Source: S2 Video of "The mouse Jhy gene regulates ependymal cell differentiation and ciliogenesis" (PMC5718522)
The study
The authors compare wild-type mice with mice homozygous for an insertional mutation in Jhy (JhylacZ/lacZ), looking at ependymal cells, the multiciliated cells lining the brain ventricles.

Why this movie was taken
It is the JhylacZ/lacZ half of a flow test; S1 Video is the wild-type counterpart. Lateral ventricle wall from a postnatal day 10 mouse was cut into 500 µm vibratome sections, kept in medium at room temperature, and 0.5 µm yellow-green fluorescent microbeads were applied to one end. Imaging was by multiphoton resonant scanning, with beads tracked in Imaris. Single panel: red spots mark tracked beads; coloured lines are bead tracks, apparently coloured by time (bar at lower right). Cilia and cells are not labelled; the grey specks are not identified. Scale bar 20 µm. The printed clock runs from about 9.8 s (first digits hard to read) to 14.53 s. Methods state 300 frames per second; the clock suggests about 30 distinct frames per second.

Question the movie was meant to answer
How do beads move over the ventricular surface of this genotype, in speed and direction?

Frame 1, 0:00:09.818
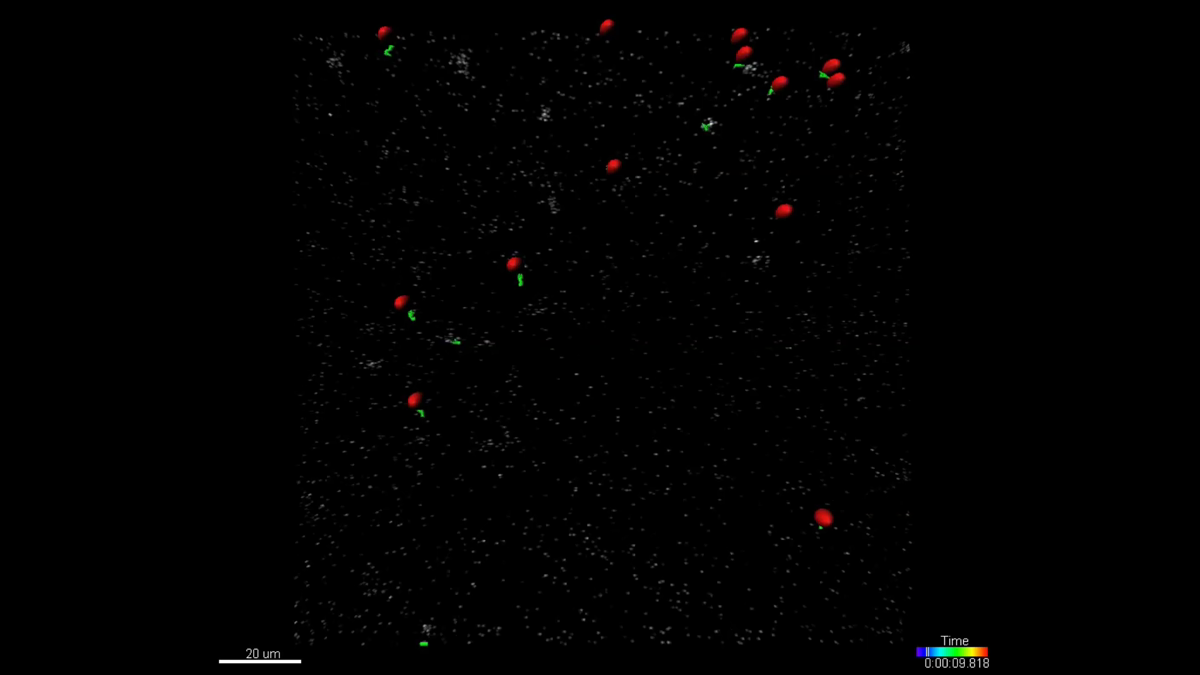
The ependyma is an epithelium of multiciliated cells lining the brain ventricles, each carrying a tuft of motile cilia on its apical surface. Dynein motors bend the axonemes. When the basal bodies within and between cells point the same way, the beats add up to a directional current of cerebrospinal fluid along the wall. At postnatal day 10 mouse ependyma is still maturing, with ciliation and alignment being completed. Earlier work tied Jhy loss to juvenile hydrocephalus and to axonemes with abnormal central pairs, which would be expected to weaken or disorganise the beat.

This test reads cilia through the fluid: beads near a well-coordinated mutant wall should travel far in a shared direction, whereas feeble or uncoordinated cilia should leave them jittering, circling or drifting.

At this moment about a dozen tracked beads are scattered over a field roughly 150 µm wide, enough to span many ependymal cells. The tracks drawn so far are only a few micrometres long, some kinked, with no obvious common direction. That hints at little net transport, but tracking may have only just begun, and one frame gives neither speed nor direction. Cilia are unlabelled, so their beating can only be inferred.

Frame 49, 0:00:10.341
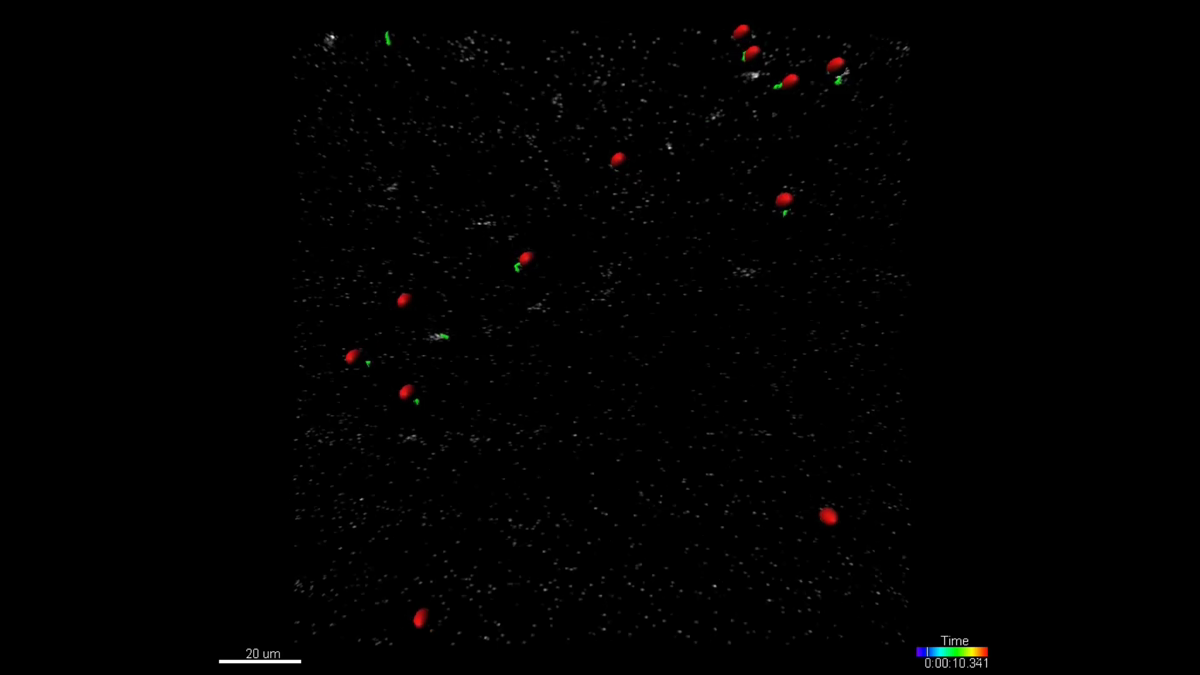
The fluid over the mutant wall is carrying beads only slowly. In about half a second, most beads that can be followed shift roughly 1 to 3 µm, or a few micrometres per second. Brownian motion alone could move a 0.5 µm bead by about a micrometre in that time, so thermal jitter probably accounts for much of the kinked paths.

The motion is not wholly random, though. Nearly all of these beads gain some ground toward the edge where several beads sit close together, while their sideways components differ: some on the two sides of the field veer apart, and others barely move. This modifies the earlier impression of no common direction. A weak, uneven ciliary current could produce it, but so could passive drift in the medium.

The drawn tracks lose older portions as they advance, so their short length does not measure total travel. Beads appearing or disappearing partly reflect intermittent detection, not changes in flow.

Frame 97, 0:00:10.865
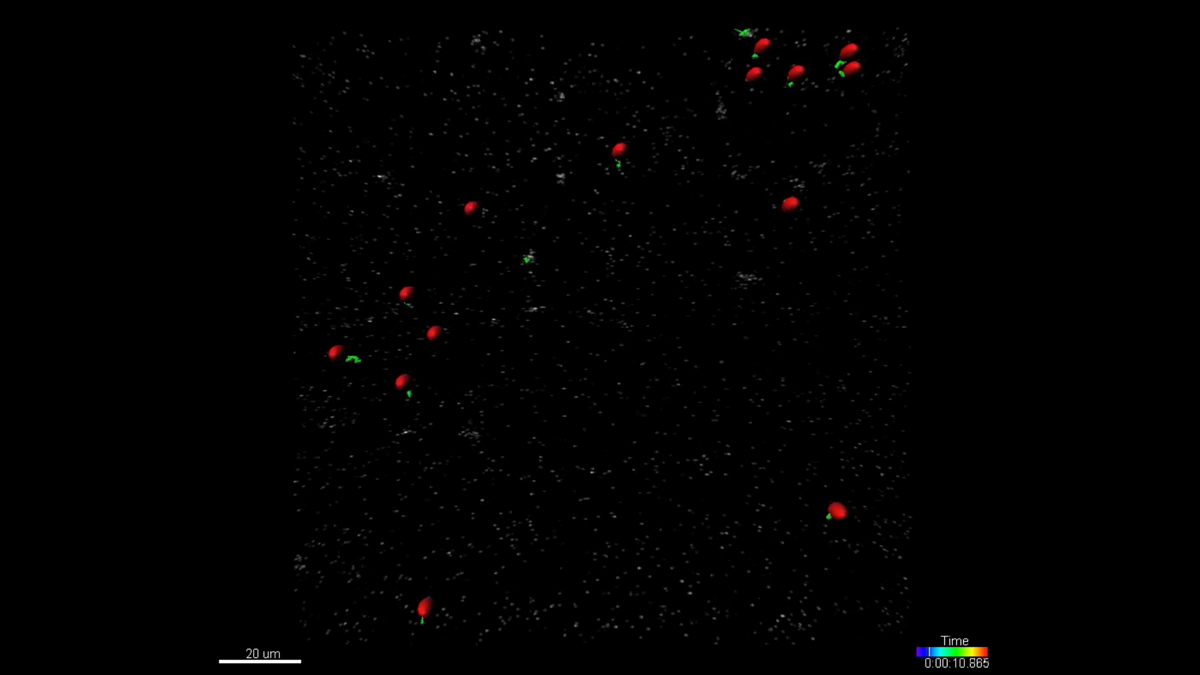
The mutant ependyma still sits beneath fluid that moves slowly but not randomly. Over this half second most beads that can be followed shift about 2 to 4 µm, roughly 3.5 to 8 µm/s, a little faster than before. Most still gain ground toward the edge with the clustered beads, although the bead just below the cluster slips back by about 1 µm. The fan persists: one flanking bead slides steadily outward by about 4 µm, while beads on the opposite side veer the other way.

Diffusion can account for the shorter steps, but it would not keep so many neighbours on similar headings, so a weak bulk flow now seems likelier than jitter alone. Jitter is still superimposed: one central bead advances, slips back and advances again. Uneven or poorly aligned ciliary pumping could spread the flow, but so could medium settling or spreading over the slice; bead motion alone cannot separate these.

One mid-field bead loses its marker, yet a faint signal stays beside its track, so it was probably undetected rather than swept away.

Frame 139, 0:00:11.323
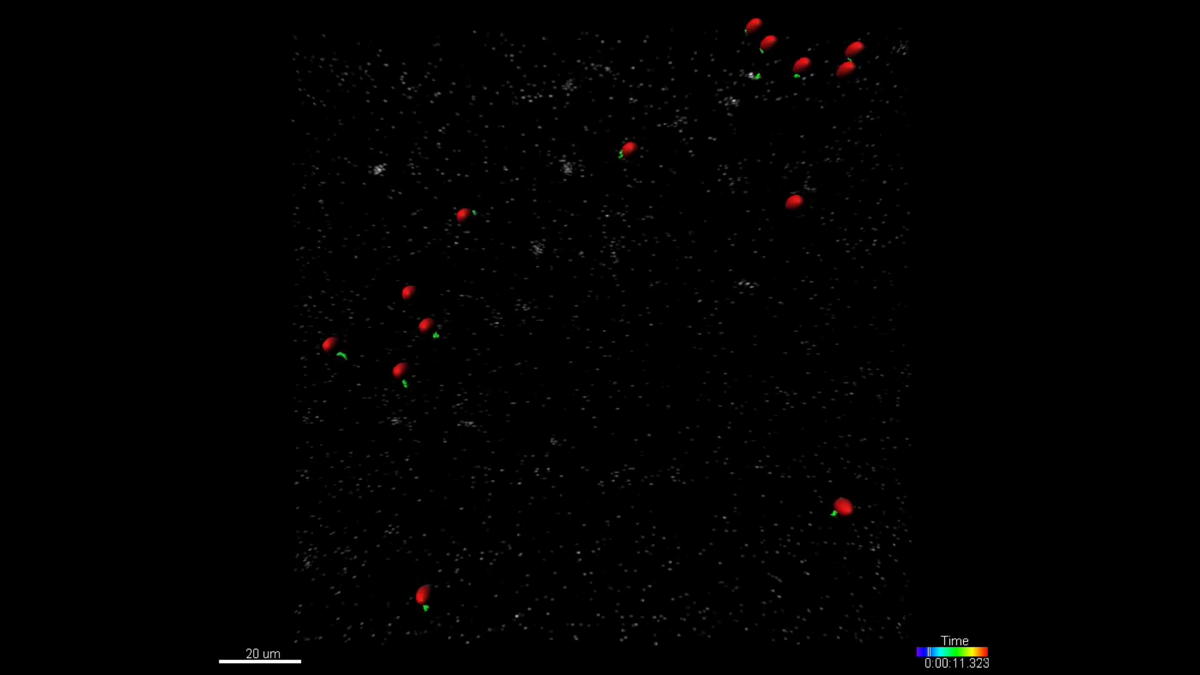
The fluid over the mutant ependyma keeps creeping the same way, but transport is weaker and less uniform than a moment ago. Most beads now move about 1 to 3 µm in 0.46 s, roughly 2 to 7 µm/s, and the fan is still discernible. The shorter steps lie within what diffusion alone could give a 0.5 µm bead, while steps near 3 µm in the shared direction are harder to explain that way.

Neighbours now disagree: on one flank a bead barely moves, while others about 10 to 20 µm away advance 2.5 to 3 µm. Another bead slips backward and sideways by about 2.5 µm, and one in the cluster moves almost purely sideways. That loosens the earlier claim that neighbours keep similar headings. Thermal jitter on a faint drift would suffice; patchy ciliary pumping or beads at different heights above the wall could also contribute.

A bead marker returns near an old track in the cluster, which again points to detection gaps.

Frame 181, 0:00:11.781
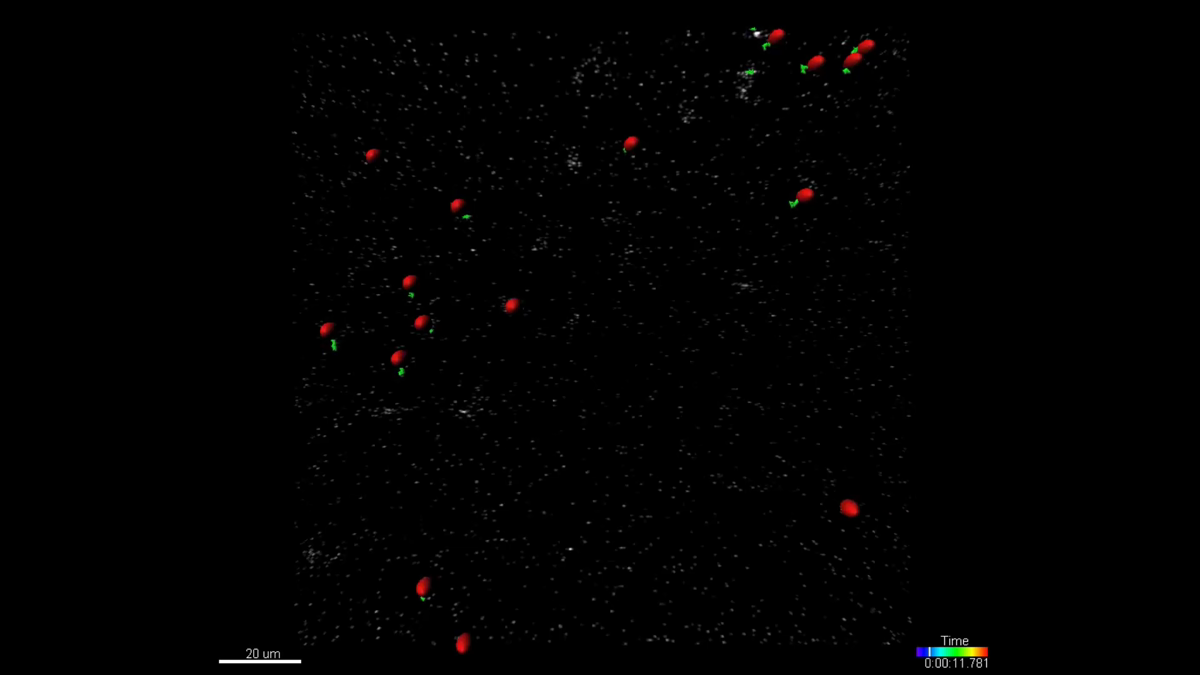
The fluid over the mutant wall regains some of its shared drift, still slow and uneven. Most beads that can be followed shift about 1.5 to 4 µm in 0.46 s, roughly 3 to 8 µm/s. The fan returns: on the flank away from the cluster, beads advance with slight outward lean, while clustered beads slide mostly outward the other way. The flank bead that barely moved before now gains about 2.5 µm, so its pause was not a lasting dead spot. One neighbour about 10 µm away advances early, then stalls. Such switching fits thermal jitter on a weak current better than a fixed mosaic of working and failed cilia, though neither uneven ciliary drive nor passive drift is excluded.

Two markers appear where diffuse grey patches already lay. Those patches are therefore probably dim or out-of-focus beads crossing the detection threshold. Tracking thus samples only some beads, perhaps at particular heights above the cilia.

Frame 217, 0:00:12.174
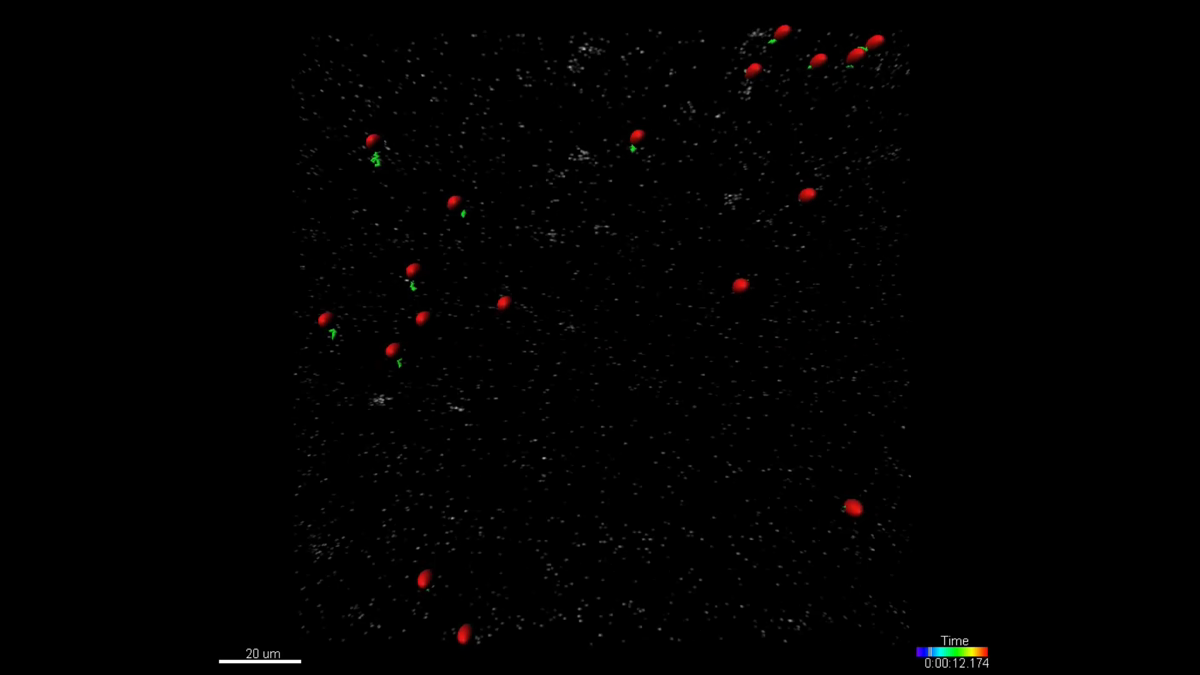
The fluid over the mutant wall keeps its weak shared drift. All sixteen beads I can follow from the previous frame gain at least a little ground toward the clustered-bead edge, moving about 0.7 to 3.6 µm in 0.39 s, or roughly 2 to 9 µm/s. Individual steps still overlap with diffusion, but thermal motion would almost never push every bead the same way, so the average of about 4 µm/s is a real, slow current.

Its strength remains uneven: beads on the flank away from the cluster gain about 5 µm/s, those on the cluster side about 2 µm/s. The cluster beads also slide outward by about 1 µm on average. On the other flank the outward lean has almost gone, apart from a few beads, so the fan is one-sided for now. Patchy ciliary pumping, passive flow or beads at different heights above the wall could each produce such unequal motion.

A newly marked bead, where a grey patch lay, slips back about 1 µm, within thermal range. Its appearance supports the dim-bead reading. Whether cilia drive the drift remains unresolved.

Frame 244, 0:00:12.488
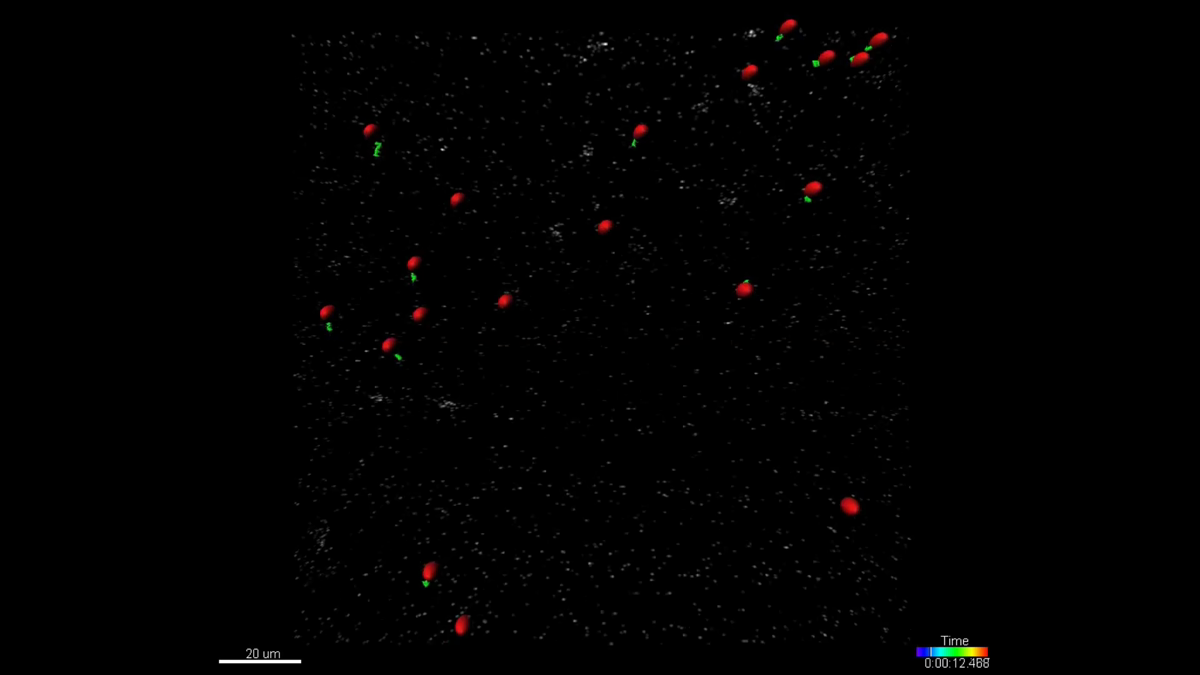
The fluid over the mutant wall keeps its slow shared drift, and the two sides of the field still differ. Fifteen of the eighteen beads I can follow gain some ground toward the clustered-bead edge, and the average advance is just under 1 µm in 0.29 s, or about 3 µm/s. On the flank away from the cluster eight beads all advance, averaging about 1.6 µm, or 5.5 µm/s, whereas cluster-side beads gain only about 0.5 µm, near 2 µm/s, while sliding outward by about 1 µm. Three beads slip back about 0.5 to 1 µm, two of them within the cluster beside neighbours that advance.

Diffusion alone should give about 0.7 µm per bead, enough to explain the slips but hardly the difference between the sides. Unequal pumping by groups of mutant cells could cause it, as could passive shear or beads at different heights. The outward fan fades on the flank away from the cluster, where some beads lean outward and others inward, so spreading is clear only on the cluster side.

A mid-field bead drops out and returns near the same place, and another is marked where grey signal already lay, again suggesting detection gaps.

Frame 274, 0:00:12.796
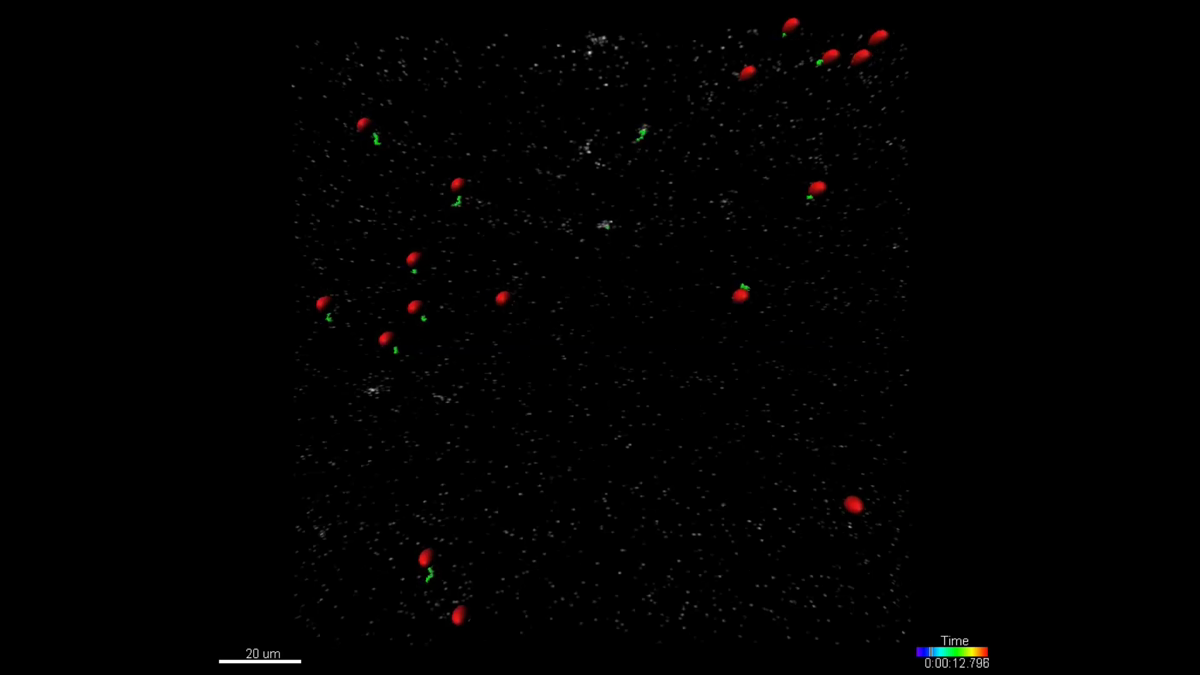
The fluid over the mutant wall keeps moving differently on the two sides of the field, and the contrast is now wider. On the flank away from the cluster, eight beads all advance toward the usual edge by about 1 to 3.5 µm in 0.33 s, averaging about 6.5 µm/s with a slight outward lean. On the cluster side, net advance is almost nil: most beads shift only 0.5 to 1 µm, partly outward. Below them a bead that had stayed nearly still slips back more than 1.5 µm late in the interval.

Diffusion should give about 0.8 µm per bead along this axis, too little to separate two groups this clearly, and the fan has partly returned. Some of the cluster's missing advance may be artificial, because its leading beads lie against the edge of the imaged field and cannot be followed past it. Uneven ciliary drive, with patches of mutant cells pumping differently, could produce a true difference; so could passive flow, or beads at different heights above the wall.

Two mid-field markers vanish without any visible sweep-away; grey signal persists at one site, so missed detection is likely there.

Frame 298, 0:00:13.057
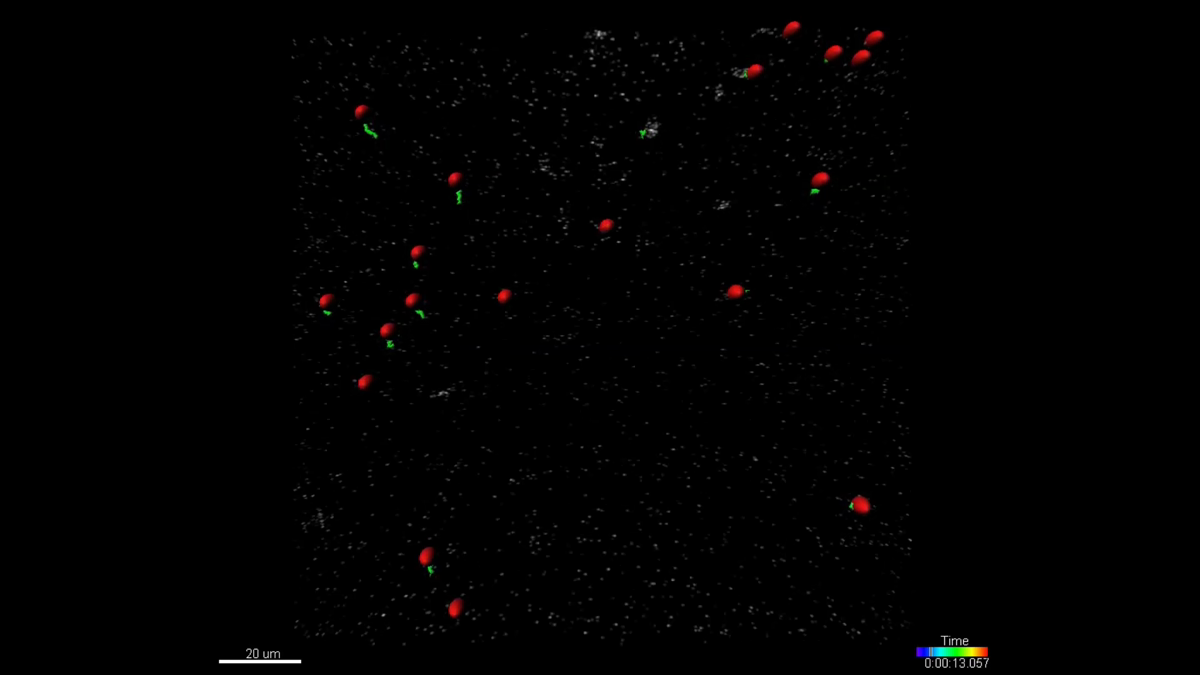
The two-sided difference in flow over the mutant wall persists. On the flank away from the cluster, all nine beads gain ground toward the usual edge, averaging about 1.5 µm in 0.26 s, or 5.5 µm/s. The eight on the cluster side average only about 0.4 µm, roughly 1.5 µm/s, hardly distinguishable from diffusion.

A contrast that has lasted for several intervals suggests a real gradient in the current, but it does not divide the field neatly: one bead below the cluster advances about 2 µm, while another bead on the faster flank barely moves. Thermal motion is large enough to account for both exceptions. The outward lean on the faster flank is not consistent in this interval. Patchy pumping by poorly coordinated cilia remains plausible; bead height and passive flow remain alternatives.

One mid-field bead regains its marker almost exactly where grey signal had stayed, confirming a detection gap and showing almost no net transport there. An abrupt 2 µm sideways jump near the cluster is probably tracking error.

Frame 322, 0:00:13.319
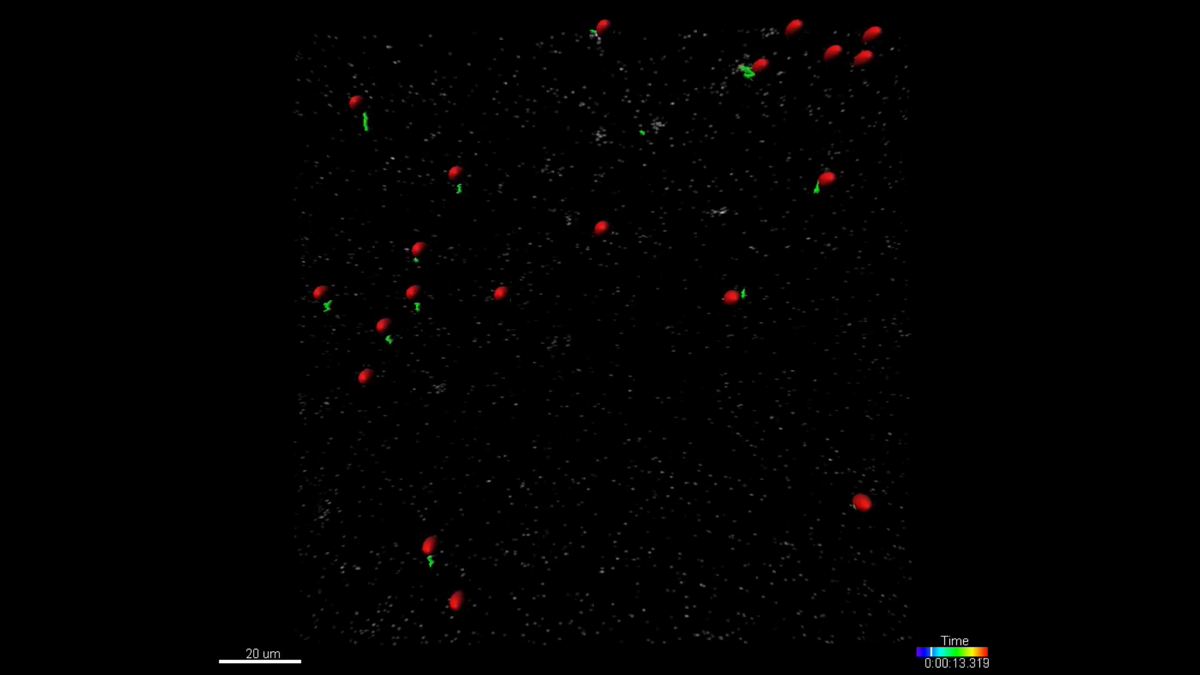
The current over the mutant wall is still lopsided. All ten beads on the flank away from the cluster gain ground toward the usual edge, averaging about 1.7 µm in 0.26 s, or 6.5 µm/s. The eight beads on the cluster side average only about 0.3 µm, roughly 1 µm/s, which diffusion could give. Between them, two mid-field beads edge sideways and slightly back.

Such persistence strengthens the case for a real gradient in the fluid. Groups of mutant ependymal cells pumping unequally are one plausible cause, but passive shear in the medium, or groups of beads lying at different heights above the wall, would look similar. Clipping of the leading cluster beads at the edge of the imaged field may also hide some of their advance.

Several flank beads make much of their gain near the end of the interval, but one such surge is not evidence of a ciliary rhythm.

The bead at the inner edge of the cluster creeps sideways, then its marker jumps back by 4 to 5 µm within 0.07 s beside a diffuse grey patch. That jump is probably a localisation error or a brief swap to a dim neighbour.

